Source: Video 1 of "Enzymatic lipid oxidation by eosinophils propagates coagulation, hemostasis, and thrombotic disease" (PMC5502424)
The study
The authors ask whether eosinophils, a type of white blood cell, play a part in clotting after vessel injury. They compare wild-type mice with mice that lack eosinophils (ΔdblGATA1, BALB/c background).

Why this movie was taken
It is one of four intravital movies (Videos 1–4) of the carotid artery in living, anaesthetised wild-type or ΔdblGATA1 mice. The caption says only "Video 1", so the genotype and the time after injury are not certain. Isolated mouse platelets were labelled with a green fluorescent dye (carboxyfluorescein ester) and injected into a vein. Filter paper soaked in 10% ferric chloride was laid on the exposed artery for 3 min to injure it, then removed, and the vessel was filmed by wide-field fluorescence microscopy with a 20× water objective. Green: labelled platelets; the paper names no other marker. Single panel, 50 frames; frame interval not stated and no clock printed. Scale bar 200 µm.

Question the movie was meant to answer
How are labelled platelets distributed at the injured artery, and does this change during the recording?

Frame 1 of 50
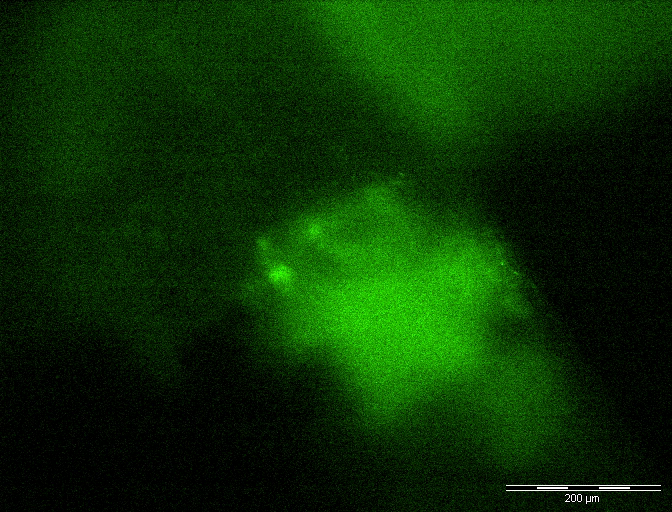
In a healthy carotid artery, the endothelium keeps platelets in passing blood from sticking. Ferric chloride damages that lining. In this model, as other work shows, platelets then adhere to the injured wall through von Willebrand factor and exposed matrix, activate, and recruit more platelets by releasing ADP and thromboxane. Thrombin strengthens their activation and makes the fibrin that holds the clot together. The study asks whether eosinophils support this process, perhaps by helping generate thrombin; only the injected platelets are labelled, so eosinophils, fibrin and unlabelled host platelets cannot be seen.

Labelled platelets already appear to have gathered at the injured artery: a broad, uneven patch of signal about 350 µm across stands out from darker surroundings, which suggests a thrombus under way rather than a bare wall. Along one margin sit a few compact foci, the brightest about 30 µm wide. A mouse platelet measures only 1–2 µm, so these are probably aggregates, though blur enlarges them. The hazy signal may combine deeper thrombus, circulating platelets and tissue autofluorescence, since wide-field imaging collects them all. One frame cannot show whether the platelets are firmly attached, whether the mass is growing, or whether blood still flows; genotype and time since injury are also unknown.

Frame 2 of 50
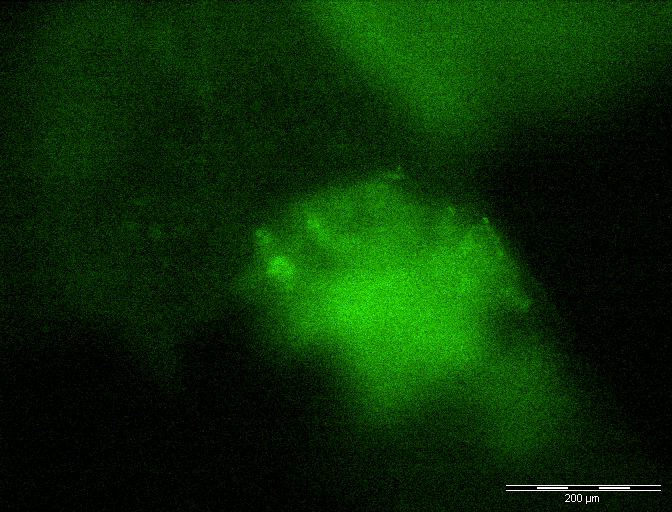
The compact foci are held in place at the injured artery, which supports reading them as platelet aggregates stuck to the wall or to clot. The three foci on one margin keep their spacing while shifting together by about 10 µm. Platelets carried freely in carotid blood, which moves at millimetres to centimetres per second, would be unlikely to keep this pattern. In such aggregates, as other work shows, activated integrin αIIbβ3 links platelets through fibrinogen and resists the pull of flow. The shared shift is probably the artery moving with the pulse or breathing, not platelets migrating.

Small points and a thin line of signal now stand out along the opposite margin. These could be newly caught platelets, but the tissue movement may simply have brought existing ones into focus. The broad patch has neither clearly grown nor brightened, so this interval shows retention rather than measurable recruitment, and it does not reveal whether blood still flows.

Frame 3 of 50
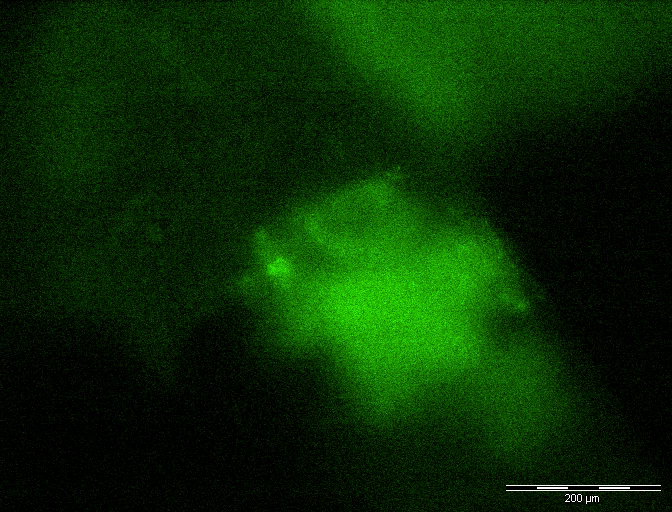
The main aggregate stays attached at the injured margin, while the finer platelet signals around it come and go. The brightest focus keeps its place and now looks more compact and irregular, as a lumpy cluster of platelets would. Its two neighbours also persist, but one now looks like a short streak and the other like a curved strand.

The small points on the opposite margin, which I noted as possible new captures, have mostly faded, although a focus farther along that edge remains. This weakens the case for stable recruitment there. They may have been loosely tethered platelets that let go: in other work, GPIb–von Willebrand factor bonds break within seconds unless integrins take over. However, some structures sharpen as others blur, so a small shift of the vessel wall through focus is at least as likely.

The broad patch keeps its extent, with no clear growth or breakup of the platelet mass.

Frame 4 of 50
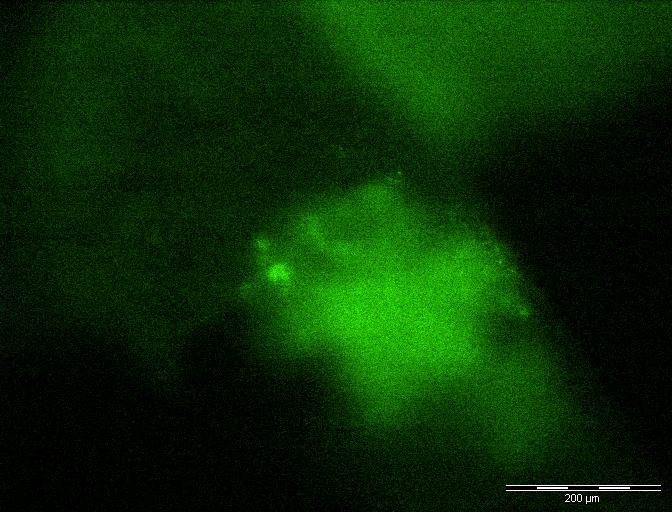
The platelet clusters remain attached, and the fine signals on the opposite margin seem to come and go with the position of the artery. The points seen in the first frame are back, whereas those that stood out in frame 2 are still faint. Detachment is therefore a poorer explanation for the fading in the previous frame: small platelets or clusters probably stay on the wall, and different ones come into focus as it moves. Fresh capture at favoured sites, where von Willebrand factor or collagen is exposed, could look similar, but the aggregates on both margins have also shifted together by about 6 µm, most of the way back to their first positions, as a pulsing or breathing-driven artery would carry them.

The brightest aggregate is still about 30 µm wide, and its neighbour has gone from a streak back to a more compact spot, more likely through refocusing than through platelets packing together. The curved strand persists. With the broad patch neither larger nor clearly brighter, the labelled platelets show stable retention over these first frames, with no measurable growth or embolization. Addition of unlabelled host platelets or fibrin would go unseen.

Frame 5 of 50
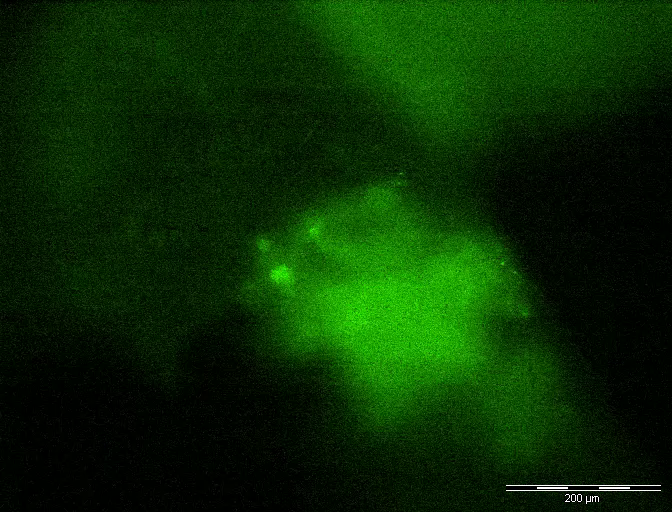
The platelet aggregates remain anchored, and the labelled deposit shows no net gain or loss. The brightest cluster keeps its size, and the foci on both margins move together by only about 3–5 µm, as expected for platelets fixed to one gently moving wall or clot.

The structure I called a curved strand now appears as a compact focus, much as it did at the start, so it is probably a small platelet aggregate seen in and out of focus rather than a stable strand. Clot retraction, in which platelet myosin pulls on fibrin through αIIbβ3, could also compact an aggregate. However, retraction usually takes minutes and would draw neighbouring clusters together, whereas these keep nearly the same spacing.

Some fine points on the opposite margin have dimmed again while others persist, which fits the same back-and-forth through focus better than repeated capture and release.

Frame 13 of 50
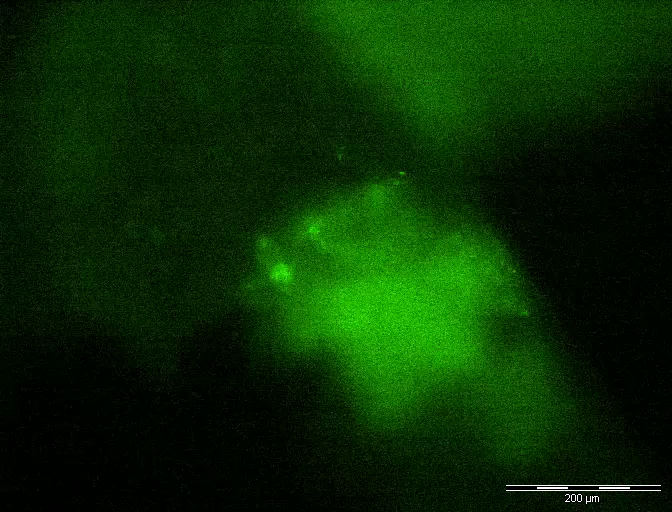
The main platelet deposit is holding, but labelled bodies are now passing along its edge. In frame 7 a streak about 50 µm long lay just outside the deposit and was gone one frame later. It was probably a platelet or small aggregate moving during the exposure: in two other recordings from this study, similar one-frame streaks run along the artery, and some bend around the deposit. Some blood is therefore probably still moving past this clot.

In frame 10 a diffuse band about 80 µm long lay along the margin beyond the neighbouring aggregate. A compact body about 10–15 µm across then sat some 80 µm further along the same margin in frame 11, and only a faint trace remained in frame 12. If this was one body, it may have been a microaggregate skimming or rolling over the clot without holding. Attached points on the wall reappear with each cycle of tissue motion, and these did not, so focus alone explains them poorly.

A faint speck now lies about 40–50 µm beyond the patch, and a point on the nearby margin is brighter; neither can yet be called recruitment. The brightest cluster and its neighbours keep their places within about 2 µm, and the broad patch keeps its extent and nearly its brightness. Visible clot retraction is therefore unlikely over this stretch, and passing labelled platelets leave no measurable net gain. Unlabelled host platelets and fibrin could still be accumulating.

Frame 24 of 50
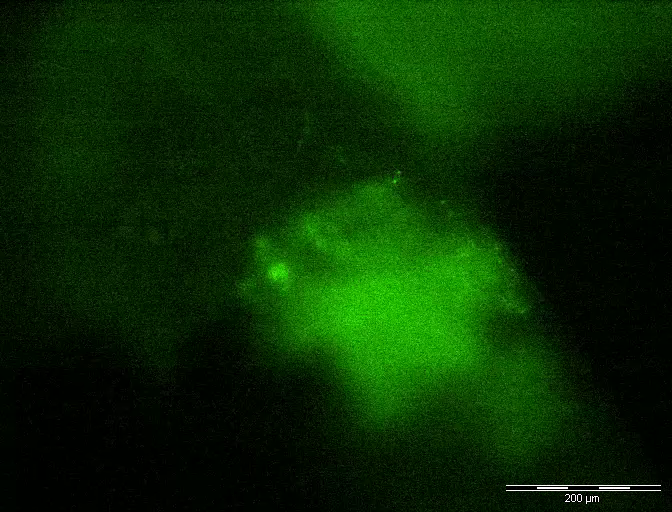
The platelet deposit is still being retained, while small labelled bodies keep skimming past it without adding to it. In frame 14 a body trailed a faint streak about 50 µm long outside the deposit. In frame 18 a diffuse body lay on the margin, and in frame 19 a compact one lay about 35 µm further along; by frame 20 it was gone. In frame 22 an elongated body about 25–30 µm long hung just off the margin, followed in frame 23 by a small speck about 20 µm away. If each pair is one body, the displacement is in the same direction along the margin as in frames 10–11, which fits slow flow or rolling over the clot better than random focus changes.

The speck I saw beyond the patch in frame 13 was not a lasting attachment as far as I can tell: its site stayed near background through two cycles of tissue motion, brightened with the frame 23 speck, and is again faint. Several bodies probably followed a similar path there.

The brightest aggregate keeps its size and place, and the broad patch keeps its outline and brightness, so bonds within the aggregate and to the wall or clot are holding, probably through αIIbβ3 and fibrin. The neighbouring aggregate has dimmed by about a tenth and looks diffuse. It may have lost or rearranged some platelets, but it has looked streaky before and recovered, so focus drift remains at least as likely. Unlabelled platelets and fibrin remain unseen.

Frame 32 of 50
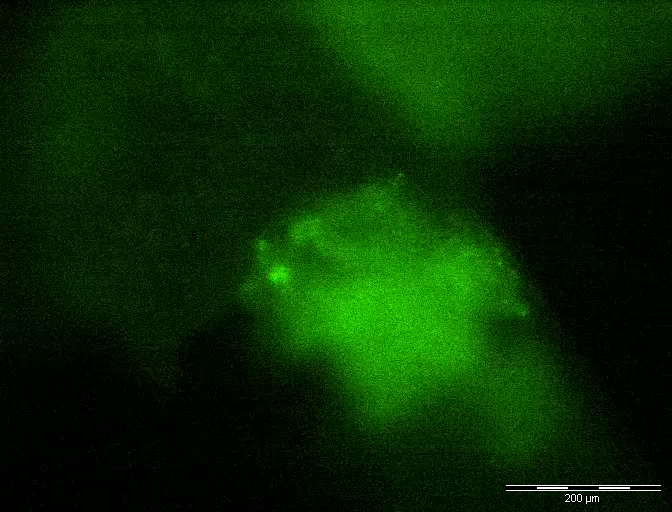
The main platelet deposit is still retained, while one labelled body travelled along its edge, lingered and was lost. In frame 29 an elongated body about 30–50 µm long lay on the margin beyond the neighbouring aggregate. In frame 30 a compact, very bright body about 12–15 µm across sat about 50 µm further along and some 20 µm outside the margin; in frame 31 it had moved only about 10 µm and was slightly elongated, and it is absent now. This was probably one microaggregate, or a platelet-coated leukocyte, that slid or rolled over the clot, was briefly tethered and then let go. In other work, GPIb binding to von Willebrand factor supports such tethering and translocation, which alone is insufficient for firm adhesion (PMC4284388). A fixed object crossing the focal plane is less likely, because nothing so bright had shown there in earlier motion cycles.

A thin streak appeared further out in frame 30 only. It resembles the one-frame streaks that run along the artery in other recordings of this study, so it was probably a moving platelet or aggregate, and blood outside the deposit was probably still flowing.

The neighbouring aggregate, which I noted had faded to a streak, is again a distinct patch about 35 µm wide. Its extra width lies on the side of the brightest aggregate and may be a second body lying against it rather than growth. The brightest aggregate and the broad patch remain unchanged, so the labelled platelets still show no lasting net gain or loss.

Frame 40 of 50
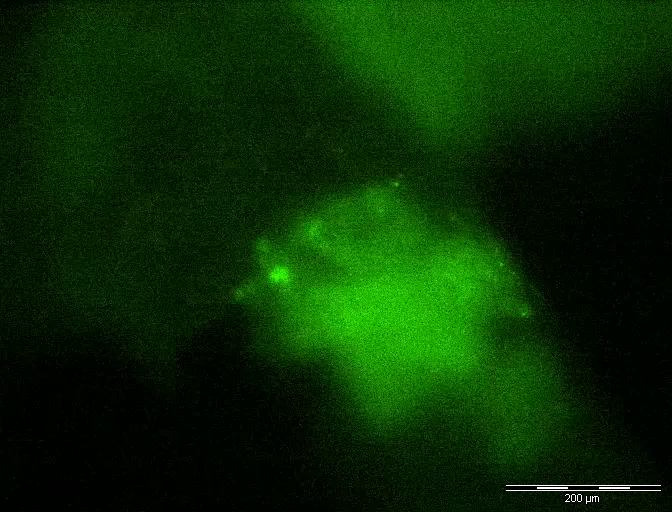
Labelled bodies are moving over the deposit, and its edge may just have gained platelets, while the main aggregates stay put. In frame 34 a small separate body lay about 30 µm from the neighbouring aggregate, toward the brightest one. In frame 36 the neighbouring aggregate looked brighter and drawn out, and in frame 37 a distinct body about 15–20 µm across stood some 35 µm beyond it, shifting about 5–10 µm further by frame 39 as it faded. This may be one microaggregate sliding past the neighbour, or platelets leaving it, or several bodies; focus contributes to the fading. The neighbouring aggregate is now a compact spot about 20 µm across, so its streak and haze within one motion cycle probably mixed refocusing with this passing body. Clot retraction explains none of this well.

A focus about 55–60 µm outside the brightest aggregate has sharpened into a short strand. Faint haze marked the site before, but its signal is now about a quarter above its usual level and higher than in any earlier frame, at any position of the moving wall. Fresh capture of labelled platelets onto an existing attachment is therefore more likely than refocusing, although one frame cannot show that they will stay.

The brightest aggregate stays about 30 µm wide and in place, and the broad patch keeps its extent and nearly its brightness. Fibrin build-up and unlabelled platelets could still go undetected.

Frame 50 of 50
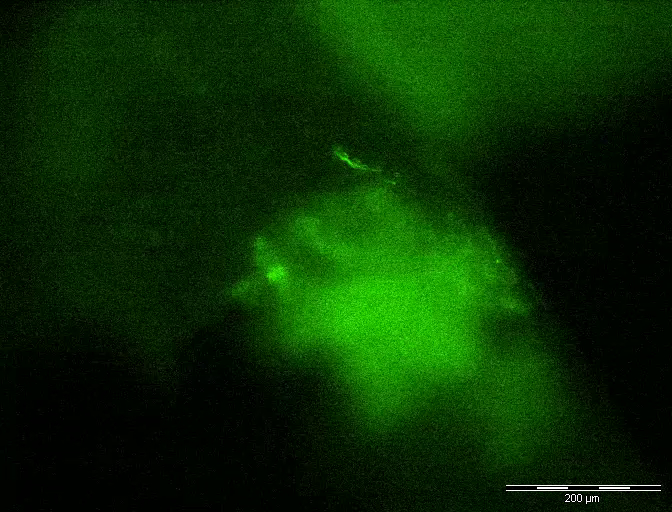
A labelled body has slid along the surface of the deposit and is now drawn out beyond its edge, while the main deposit holds. The body, about 15–20 µm across, moved from inside the patch toward its tip: 26 µm between frames 41 and 45, only about 6 µm from 46 to 47, then 22 µm outward to the margin by 48. It advances even when frames at the same point of the tissue-motion cycle are compared, so neither wall movement nor a fixed object entering focus explains it. Stop-and-go movement fits a microaggregate, or a platelet-coated leukocyte, rolling over the clot and catching briefly, perhaps through von Willebrand factor.

In frame 49 the body is gone from the margin, and a bright head with a thin tail, about 33 µm long in all, lies some 34 µm away; in frame 50 it is a wavy strand about 70 µm long. Its total signal is similar to the body's, which suggests the same material. Flow may be stretching a still-tethered aggregate, with the inner end near the persistent points at the tip of the deposit. Alternatively, it is the path of a body moving during the exposure, as in the one-frame streaks of other recordings. Its similar inner end in both frames mildly favours a tether. Detachment is not seen before the recording ends.

The focus outside the brightest aggregate, which had just brightened, stayed about 20–40% above its earlier level through every motion cycle. The edge therefore probably gained a small platelet cluster that held. The other aggregates and the broad patch show no clear net growth or loss.

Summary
Ferric chloride damages the endothelium, letting platelets stick. In other work, von Willebrand factor and matrix capture them, αIIbβ3 cross-links them, and thrombin and fibrin consolidate the clot. Here, compact foci, probably platelet aggregates, are already present in frame 1, so their initial capture was missed. From frames 1 to 50 the brightest aggregate, about 30 µm wide, stays in place, and the broad patch keeps its extent and, within about 5–8%, its brightness. The artery moves back and forth by about 10 µm every four frames or so, and attached points come into focus in step with it. Against this stable core, labelled bodies repeatedly skim the edge (frames 7, 10–11, 14, 18–19, 22–23, 29–31) and are lost. One slid along the surface over frames 37–48, about 70 µm in all, and was probably drawn into the strand of frames 49–50. A small focus at the edge brightened in frame 40 and stayed brighter. The clot thus has a held core and an active, exchanging edge. Frame interval, genotype and time after injury are unknown.

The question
The movie answers this partly. Labelled platelets are unevenly distributed: compact aggregates cluster along one margin of a broad, hazy patch, with smaller points on the opposite margin (frames 1, 13, 32). This arrangement persists to frame 50, without clear growth, shrinkage or loss of a large piece. Change is confined to the edge: passing or rolling bodies, and one probable small, lasting gain from frame 40. One-frame streaks outside the deposit (frames 7, 30) resemble those along the artery in Videos 3 and 4, so blood was probably still moving past, though its speed cannot be measured. How much of the haze is platelets is unclear, because wide-field imaging also collects deeper signal and autofluorescence. The movie cannot show total clot size and, with its own genotype unknown, says nothing about eosinophils.

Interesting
1. Wherever two successive positions can be paired as one body before frame 49, the displacement along this margin is in the same direction (frames 10–11, 18–19, 22–23, 29–31, 37–48). Bodies of 10–20 µm could be microaggregates or leukocytes carrying labelled platelets, rolling where flow slows at the clot. Confidence in movement is high for frames 37–48 and moderate elsewhere; identity is unknown. Faster imaging with a leukocyte label would tell.

2. The strand of frames 49–50 carries about as much signal as the body that vanished beside it. It may be a tethered aggregate stretched by flow, perhaps on von Willebrand factor or fibrin, or the blurred path of a body leaving. Confidence is low to moderate; short exposures with labelled von Willebrand factor and fibrin would test it.

3. The focus outside the brightest aggregate rose by about a quarter in a single frame and stayed up through every later motion cycle. That fits capture of a small cluster better than gradual focus drift, though a lasting local shift of the tissue could mimic it. Confidence is moderate; optical sectioning would test it.

